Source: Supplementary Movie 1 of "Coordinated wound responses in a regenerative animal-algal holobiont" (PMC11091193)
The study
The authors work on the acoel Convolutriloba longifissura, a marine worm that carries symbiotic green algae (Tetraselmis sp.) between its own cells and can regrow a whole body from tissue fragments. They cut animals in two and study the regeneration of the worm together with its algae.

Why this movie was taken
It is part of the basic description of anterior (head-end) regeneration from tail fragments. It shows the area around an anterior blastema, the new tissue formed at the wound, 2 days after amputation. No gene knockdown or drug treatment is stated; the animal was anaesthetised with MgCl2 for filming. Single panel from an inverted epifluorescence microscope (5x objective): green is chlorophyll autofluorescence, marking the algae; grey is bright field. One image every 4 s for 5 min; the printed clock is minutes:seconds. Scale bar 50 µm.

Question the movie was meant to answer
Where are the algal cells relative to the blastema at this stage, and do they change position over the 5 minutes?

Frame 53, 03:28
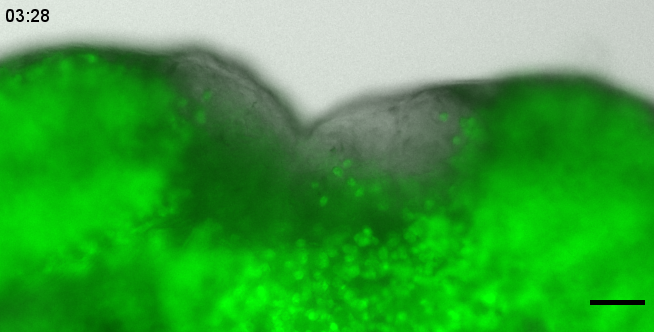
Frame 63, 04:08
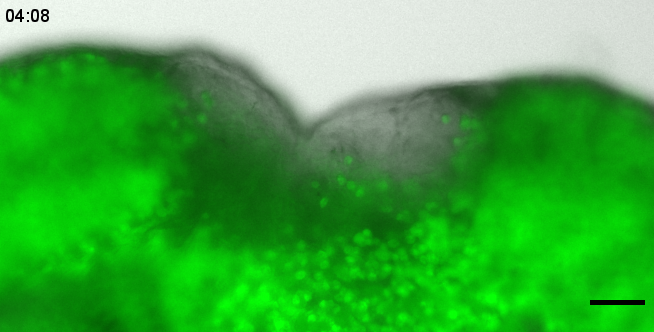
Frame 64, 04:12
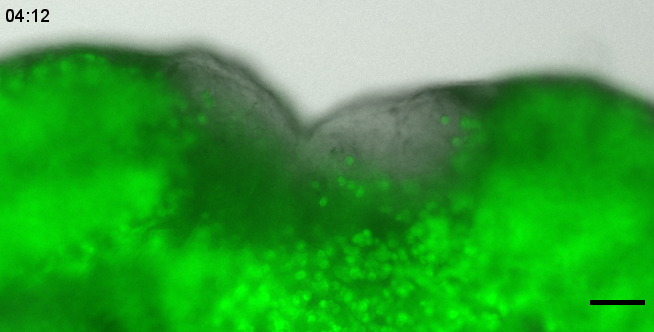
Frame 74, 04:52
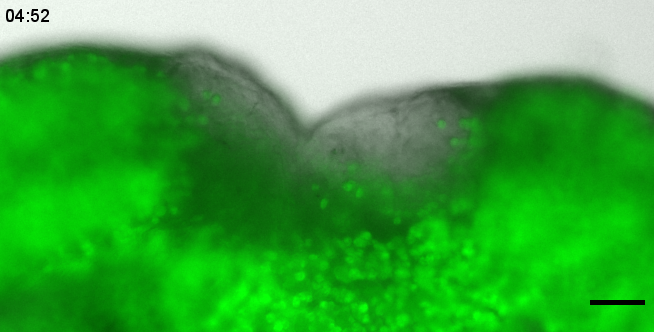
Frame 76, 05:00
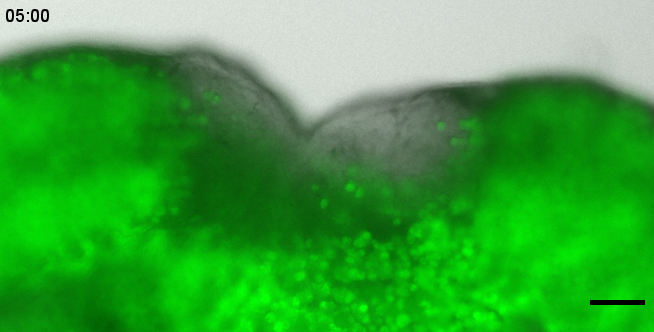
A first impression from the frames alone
A single symbiont leaves the lobe base and enters nearly algae-free new tissue in a fast burst. Earlier notes: a patch at the lobe base stretches and splits, and one alga moves about 11 µm inward, briefly near 30 µm/min, then another 8 µm or so, and stays. The contact sheets agree with a pair of algae near this border late in the movie. Inference: this may be a direct view of one step of blastema colonisation, with algae entering singly through gaps rather than being carried in as a front. The burst is about three times faster than the flank alga, which may mean a different mechanism, such as sudden release from a tight gap. One event cannot establish a rate.

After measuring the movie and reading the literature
One alga slips into regrowing worm tissue
In one regrowing acoel worm, a single symbiotic alga breaks from a clump at the edge of the new tissue and moves about 19 micrometres further in over 96 seconds, but other algae there move outward too, and short dashes of similar speed are seen in the authors' other movie.

Two limits come first. This is one alga in one animal, and without a z-stack its true origin cannot be tested. What drives it cannot be tested either.

What is seen: two days after the cut, the new head tissue is a pale two-lobed bud in front of dense green algae. At the base of the left lobe a green patch stretches between frames 50 and 54 and by frames 55-58 has split in two. One body stays. The other moves about 10 µm in 32 s, almost pauses, then moves nearly 8 µm more, 18-19 µm net. Its peak is 31-34 µm/min between frames and 27-30 µm/min over 12 s, stable over 12 repeated fits. The kymograph shows one continuous streak. Drift and the stationary neighbour rule out whole-tissue movement.

Several parts of the description fail. The alga is still moving at the end. It finishes beside an alga present from the first frame, which itself backed out by 8 µm. The burst is 1.6 times the flank alga's peak, not three times. And the patch brightened before the split while the mover looked wide and dim, so it may have risen into focus; attempts to find it before the split failed.

Does it need a special mechanism? It is extreme for this movie: 1 of 41 sparse tracks reaches 29 µm/min over 12 s. That counts against calling it ordinary. But 17 of 213 tracks in the 3-day movie reach it, several convincing by eye. I therefore prefer ordinary irregular motility, at about 75%.

Is it colonisation? Among 6 algae within 60 µm of the edge, 3 moved inward, 2 outward and 1 did not change. At 3 days, 22 of 76 moved toward the edge and 18 away; an earlier forward lean did not survive that correction. Movement both ways is shown; net entry is not.

The paper already says that algae are motile, mostly excluded at 2 days and moving freely in and out by 3, traces one inward mover in Fig. 1i, and infers random dispersal. The review file shows these movies were used to answer how algae enter. Supplementary Fig. 1 draws no algae in new tissue on day 2, though Fig. 1f shows green specks near the blastema base then. What is left is one measured move at the margin at 2 days: a small refinement.

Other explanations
1. Sudden release from a tight gap, a distinct mechanism (about 10%). For: elongation, then fast, then slow, and the near-unique speed in the sparse zone. Against: C speeds up again to 12-17 µm/min in frames 66-68 and similar speeds occur at 3 dpa. Not testable: no gap is resolved.

2. C was already in or under the lobe and rises into focus while moving (about 25% as a contribution, 5-10% as the whole story). For: wide dim image during the burst and prior brightening. Against: a continuous lateral streak of about 20 µm.

3. Carried by local host tissue (under 5%). A and B stay nearly put.

4. Cell division (under 3%). A split in seconds followed by a long run is too fast (established knowledge).

5. Directed colonisation (about 5%). Raw front tracks at 3 dpa leaned forward, 25 against 13 of 63. Measured from the edge the lean nearly vanishes, 22 against 18 of 76. At 2 dpa it is 3 against 2 of 6, too few to exclude a bias.

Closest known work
PMC11091193 (source, opened) is the nearest. Same: single algae move toward and out of new tissue; one inward mover is traced at 3 dpa (Fig. 1i). Differs: at 2 dpa it says only 'mostly restricted', with no speed in the passages read. Left as new: one measured inward move at 2 dpa.

PMC4183113 (opened by passages), Symsagittifera roscoffensis review. Same: Tetraselmis algae lie in extracellular spaces of the parenchyma, after losing theca, flagella and eyespot. Differs: no live movement or blastema entry in the passages read.

PMC4736034 (not opened; title and abstract opening), head regeneration in S. roscoffensis; the opening concerns brain and behaviour.

Searches in checks showed no open paper measuring algal movement into an acoel blastema.

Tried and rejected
- Normalised phase correlation gave exactly zero drift for every frame, implausible; replaced by least-squares patch registration.
- Fits at frame 50 were unstable: repeats gave spurious single-step peaks of 33-101 µm/min and net values of 4-12 µm. Restricted to frames 52 onward, results are stable. My earlier 11.2 and 19.8 µm from frame 50 are replaced by about 10.0 and 18.5.
- First 3 dpa edge-depth test used a wrong background seed and returned zero for every track. It was invalid and was redone after checking depths at known points.
- The forward lean of raw 3 dpa front tracks is dropped: it did not hold against the edge.
- Locating C before the split by two-source fitting failed.
- The 4-toward, 6-away count of 23 tracks mostly covers tissue behind the lobe; the count of 6 in the margin is used instead.
- Dense-region tracks were not relied on, because links can swap.

